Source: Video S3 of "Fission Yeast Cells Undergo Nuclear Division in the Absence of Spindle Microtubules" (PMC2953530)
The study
The authors work with fission yeast (Schizosaccharomyces pombe), whose mitosis is closed: the nuclear envelope stays intact and the spindle forms inside the nucleus. They remove spindle microtubules with the depolymerizing drug carbendazim (MBC) or with tubulin mutants, and follow the nucleus and the cell cycle.

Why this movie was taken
Most of the study's experiments use MBC in a cytokinesis mutant at 36.5°C; this movie looks at the nucleus in a different background. The cells are nda3-KM311, a cold-sensitive beta-tubulin mutant that has no spindle microtubules at low temperature. They were grown at 30°C, shifted to 19°C, and filmed at 19°C with 20 µg/ml MBC. Uch2-GFP, the only marker, labels the nuclear envelope and is shown in grey. Single panel, widefield microscope (Zeiss Axiovert 200M), one frame per minute, 33 frames (about 32 min). The time between the temperature shift and the first frame is not given, and no clock or scale bar is given.

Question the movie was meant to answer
What do the shape and outline of the nuclear envelope do over time in a cell without spindle microtubules?

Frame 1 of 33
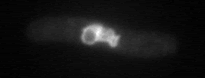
A fission yeast cell is a walled rod with one nucleus near its middle. Mitosis is closed: spindle microtubules normally assemble inside the intact nucleus and elongate, segregating the chromosomes and stretching the envelope into a dumbbell that resolves into two daughter nuclei. Because the envelope must roughly keep its volume while becoming two spheres, it also needs extra membrane; in normal S. pombe mitosis its area grows by about a third (PMC4728079). Here the cold-sensitive beta-tubulin and MBC together should remove the spindle and most cytoplasmic microtubules, so the movie tests what the envelope does without their pushing force.

The nucleus is already far from the smooth sphere of interphase. Uch2-GFP outlines a rounded lobe with a dark round interior, joined to a smaller, irregular lobe that ends in an angular tip. The brightest signal lies between the lobes, directly beside the dark region. It could be folded envelope, or Uch2-bearing nucleoplasm beside a nucleolus that excludes it, with widefield blur adding overlapping layers. The lobes look continuous, with no clear gap. This shape suggests surplus membrane for the enclosed volume, or forces acting from the cortex, chromatin or endomembranes. The cell is long for its width, consistent with a delay in division, but chromosomes, spindle pole bodies and cell-cycle stage are unmarked, so mitosis is inferred. The deformation began before filming.

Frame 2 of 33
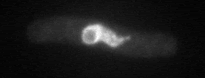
The irregular lobe of the nuclear envelope is being remodelled within a minute, while the rounded lobe holds its shape and position. The angular tip has sharpened into a thin, tapering protrusion that reaches roughly a third of a cell width farther toward one cell end, and the lobe behind it has become a smoother, slanted sleeve. The deformation is therefore active, not a fixed scar of an earlier failed division.

A narrow point suggests membrane drawn out by a local force, as tethers form when membranes are pulled at one spot, and slack membrane would make this easy. With the spindle presumably absent, the pull could come from actin, links to the endoplasmic reticulum or cortex, or residual microtubules; none is labelled. The rounded lobe may resist because it holds most of the nuclear contents, but that is a guess. Part of the apparent growth could be the tip turning into focus, since widefield shows little depth.

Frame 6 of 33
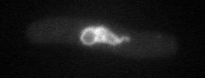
The nuclear envelope keeps redistributing between its lobes without separating. Over these four minutes the slanted sleeve becomes a wedge: its far corner draws in, while the part beside the rounded lobe broadens, so membrane and probably nuclear contents shift back toward that lobe. The rounded lobe stays about the same size, so this looks like local reshaping rather than the whole nucleus swelling or shrinking.

The thin protrusion persists, but its tip stays in nearly the same place while the sleeve behind it changes, ending slightly blunter. That fits a tether held at a distant attachment better than one under steady extension, though the anchor is unseen.

Between the lobes, the bright Uch2-GFP signal varies from a transverse band to a broad patch, but its inner edge always lies against the dark round region, which keeps its size. A fixed boundary explains this more simply than folds that wander: the dark region is probably the nucleolus, excluding Uch2-GFP, with Uch2-bearing nucleoplasm or envelope beside it. A crease there remains possible, and widefield overlap hides whether the lumens connect. Nothing yet shows nuclear division.

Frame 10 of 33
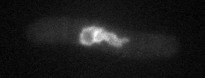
The nuclear envelope is developing a waist along its sleeve while staying in one piece. A notch opens on one flank within two minutes, partly fills over the next minute and then reopens deeper, as the wedge beside the rounded lobe loses its breadth. The nucleus now reads as a rounded lobe, a middle segment and a slanted outer segment. The indentation is mostly one-sided and comes and goes within a minute, so bending or buckling of slack membrane explains it better than a ring closing around the nucleus. Contents probably shift between segments, but none are labelled.

The protrusion's tip again stays nearly put while the membrane behind it moves, which supports a held end. The rounded lobe keeps its size, becoming slightly less circular. Its dark round interior is unchanged, as expected of a compact nucleolus excluding Uch2-GFP, though no nucleolar marker confirms it.

The bright band stays against the edge of this dark region while the sleeve beyond it reshapes, which again suits a boundary between nucleolus and Uch2-bearing nucleoplasm. A crease or true partition cannot be excluded in widefield.

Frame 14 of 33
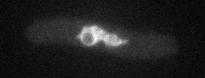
The nuclear envelope is now deforming on the rounded lobe too, which earlier looked like the stable part. Within a minute this lobe raises a corner on one shoulder, which lasts about two more minutes and then merges into a broader, angular shoulder. In the latest frame a small point also appears on the side facing the nearer cell end, too new to call a second tether.

The dark interior stays round and becomes off-centre as the envelope around it turns angular. That suits a stiff body such as the nucleolus, with slack membrane moving around it, though no nucleolar marker confirms this.

The notch partly fills and reopens twice, ending about as deep as before but closer to the rounded lobe. It is reversible buckling so far, with no net progress toward constriction. The middle segment becomes a slanting bridge and the outer segment a compact, tapered lobe, its tip still nearly fixed. The nucleus looks two-lobed again, but the envelope remains continuous and shows no division.

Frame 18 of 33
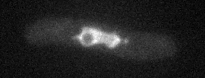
The nuclear envelope reverses its waist and draws out a second protrusion, so it is now pointed toward both cell ends. The notch fills progressively over three minutes and the slanting bridge widens into a thick sleeve, which supports reversible buckling over progressive constriction. In the last minute a shallow waist returns, now with a slight dip on the opposite flank as well.

On the rounded lobe, the small point I called too new blunts briefly, then re-extends over the last two minutes as a tapered process. A second tether is now credible. Both lie near the cell's long axis, suggesting opposed pulls or residual internal rods pushing; an intranuclear microtubule bundle can draw out one or two such tethers in interphase fission yeast (PMC1993828). Neither source is labelled here.

At the other end, the outer lobe blunts while the old tip holds its place. Its stalk thins, and the tip now looks like a bead on a faint neck. Tube pearling or defocus could explain this; a similar bead rejoined earlier, so scission is not established.

The bright band becomes patchier but still lies against the presumed nucleolus, which stays round.

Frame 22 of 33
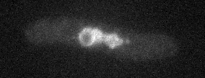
The nuclear envelope is pinching into two lobes again, and this time the waist narrows from both flanks. The sleeve is still thick for the first minute, then indents on both sides and thins over the next two minutes into a short neck, slightly narrower than the earlier waists at this place. One-sided buckling, my earlier reading, no longer explains this well. Slack membrane settling into two rounder lobes, with contents drawn to either side, fits better, as could a force pulling the lobes apart. Strong signal still crosses the neck, so the nucleus has not visibly divided, and earlier waists reopened.

The rounded lobe loses its angular corner. Its process lasts two more minutes and then shrinks to a faint trace, so that second tether was transient or left focus. The presumed nucleolus stays wholly in this lobe, so any split here would probably partition it unequally. The outer lobe becomes knobbly and extends toward the old bead, which barely moves, again suggesting an anchored tip. The bright band keeps its place beside the nucleolus while the envelope farther out pinches, so the pinch lies away from that boundary.

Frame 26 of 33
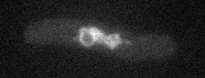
The nuclear envelope tightens its neck further, then the junction broadens again. The neck shifts toward the outer lobe as the larger lobe tapers into a cone. After a slightly thicker minute, the neck narrows to about a third of the cell width, the tightest so far, and this includes optical blur. Uch2-GFP dims only modestly there, so the two lobes are still joined or pressed together. One minute later a broader, diffuse bridge spans the lobes. A neck that persisted and refilled is the simplest reading; tilt or defocus could also blur two touching surfaces together, so neither scission nor refusion is established.

Repeated narrowing at about this place suggests a preferred weak point between two bodies of contents, more than random buckling. With spindle microtubules presumably absent, slack membrane and chromatin or cortical pulling remain candidates.

The outer lobe compacts into an angular, diamond-like body, while its bead stays nearly fixed on a faint stalk, still consistent with anchorage. The larger lobe regains its shoulder and keeps the presumed nucleolus, so the partition remains unequal.

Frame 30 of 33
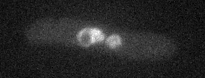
The nucleus now appears to divide in two, without a functional spindle as far as the treatment ensures. The bridge is lost within one minute, leaving a narrow cleft between the lobes that stays through the next three. Signal in the cleft is about two-thirds that of the smaller body, well below any earlier neck but above the cytoplasm. Blur from two closely spaced bodies would give this, so separation is likely, although contact or a thin membrane tube could still link them.

Both bodies shed their corners. The outer one becomes nearly round, while the larger stays about one and a half times as long as wide, so it is not a sphere and may still carry spare envelope. The distal bead vanishes a minute after the cleft opens, by retraction, detachment or defocus, yet the outer body hardly moves, so a pull there is not needed to keep the lobes apart. A faint spot flickers beyond the larger body, near where the second protrusion had ended, in one frame.

The products are unequal: the smaller has about 30% of the combined projected area, and the larger keeps the presumed nucleolus. The bright half beside it persists as a broad domain, probably Uch2-rich nucleoplasm. The smaller body has a similar width but no comparable dark core, so the dark region is not simply the lumen seen through a shell. Chromosome distribution remains unknown.

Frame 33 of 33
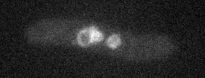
The two nuclear bodies stay apart to the end, about six minutes after the bridge was lost, and in the last two minutes the cleft opens into a clear gap. It roughly doubles in width and its signal falls from two-thirds to half that of the smaller body. Most of this comes from the larger body's facing edge drawing back while the smaller one nearly keeps its place. Two connected lobes under tension would probably tend to rejoin or reopen their neck, as they did before, so lasting and growing separation strengthens the case for scission, though a very thin tube could still escape widefield.

The smaller body flexes but stays compact. The larger one raises a new corner in the last minute, so its envelope probably keeps some slack, or is still being pulled. The presumed nucleolus remains there. A faint spot flickers again beyond its outer side, too brief to call a renewed tether.

With a functional spindle presumably absent, the envelope fluctuates, necks repeatedly and apparently divides unequally. The driving force, the chromosome distribution and any septum are not shown.

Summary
In closed mitosis, spindle elongation normally stretches the intact nuclear envelope into a dumbbell that resolves into two nuclei. With mutant beta-tubulin at 19°C plus MBC, that push should be absent, yet the envelope remodels throughout. At 0 min Uch2-GFP already outlines two joined lobes, suggesting surplus membrane or earlier deformation. By 1–5 min the outer lobe carries a thin protrusion whose tip stays nearly fixed. From about 6 to 17 min the waist repeatedly opens and closes, and the rounded lobe becomes angular and sends a transient process toward the opposite cell end. Around 18–21 min both flanks draw in. The neck tightens to about a third of the cell width at 24 min and broadens again at 25 min. At about 26 min the bridge disappears, leaving a narrow cleft that becomes a clear gap only at 31–32 min. The split is unequal: the larger body keeps a dark, presumably nucleolar region and about 70% of the projected area. Slack membrane, chromatin or cortical forces could drive this, but none was tested here.

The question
Without a functional spindle, the nuclear envelope does not stay spherical or keep one fixed deformed shape. It extends protrusions, buckles, necks reversibly and finally appears to resolve into two separate, unequal nuclear bodies. The smaller is nearly round, while the larger stays elongated and angular. The movie answers the shape question clearly for this one cell: frames 1, 6 and 18 show the connected, changing outline, frame 25 the tightest neck, frame 26 its broadening, and frames 27–33 the lasting separation, clearest at 33. It answers complete fission only partly, because a very thin tube could escape widefield. In the study's movie of an MBC-treated cytokinesis mutant, a round nucleus also ruffles and forms two unequal bodies, and faint signal still spans the gap between them at the end. The present movie does not establish a mitotic stage, chromosome segregation or the force involved, and without tubulin imaging, loss of all microtubules rests on the treatment.

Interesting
First, the presumed nucleolus keeps its size and roundness throughout and stays in the larger body, with no comparable dark region in the smaller one. The bright band beside it stays at its edge in every frame, so it is probably Uch2-bearing nucleoplasm more than a wandering fold. Nucleolar material, and perhaps rDNA-bearing chromosomes, may be inherited unequally. I am fairly sure of the asymmetry, less of its identity; nucleolar, histone and rDNA markers would test it.

Second, the distal tip stays nearly fixed while the envelope behind it moves, then vanishes soon after the split. It could be anchored to cortex, endoplasmic reticulum or a residual microtubule, or be held by actin; in other mitotically arrested fission yeast, including another beta-tubulin mutant, actin displaces the nucleus (PMC7814194). Confidence is moderate to low, given defocus. Z-stacks with ER, tubulin and spindle-pole markers, plus actin disruption or laser cutting, would distinguish these.

Third, the neck repeatedly narrows and reopens before the bridge is lost, suggesting a threshold set by membrane supply or by separating contents. I am confident of the reversals, not the cause. Changing lipid synthesis or condensin activity would probe it, while photobleaching a nucleoplasmic GFP in one lobe would show when exchange stops.

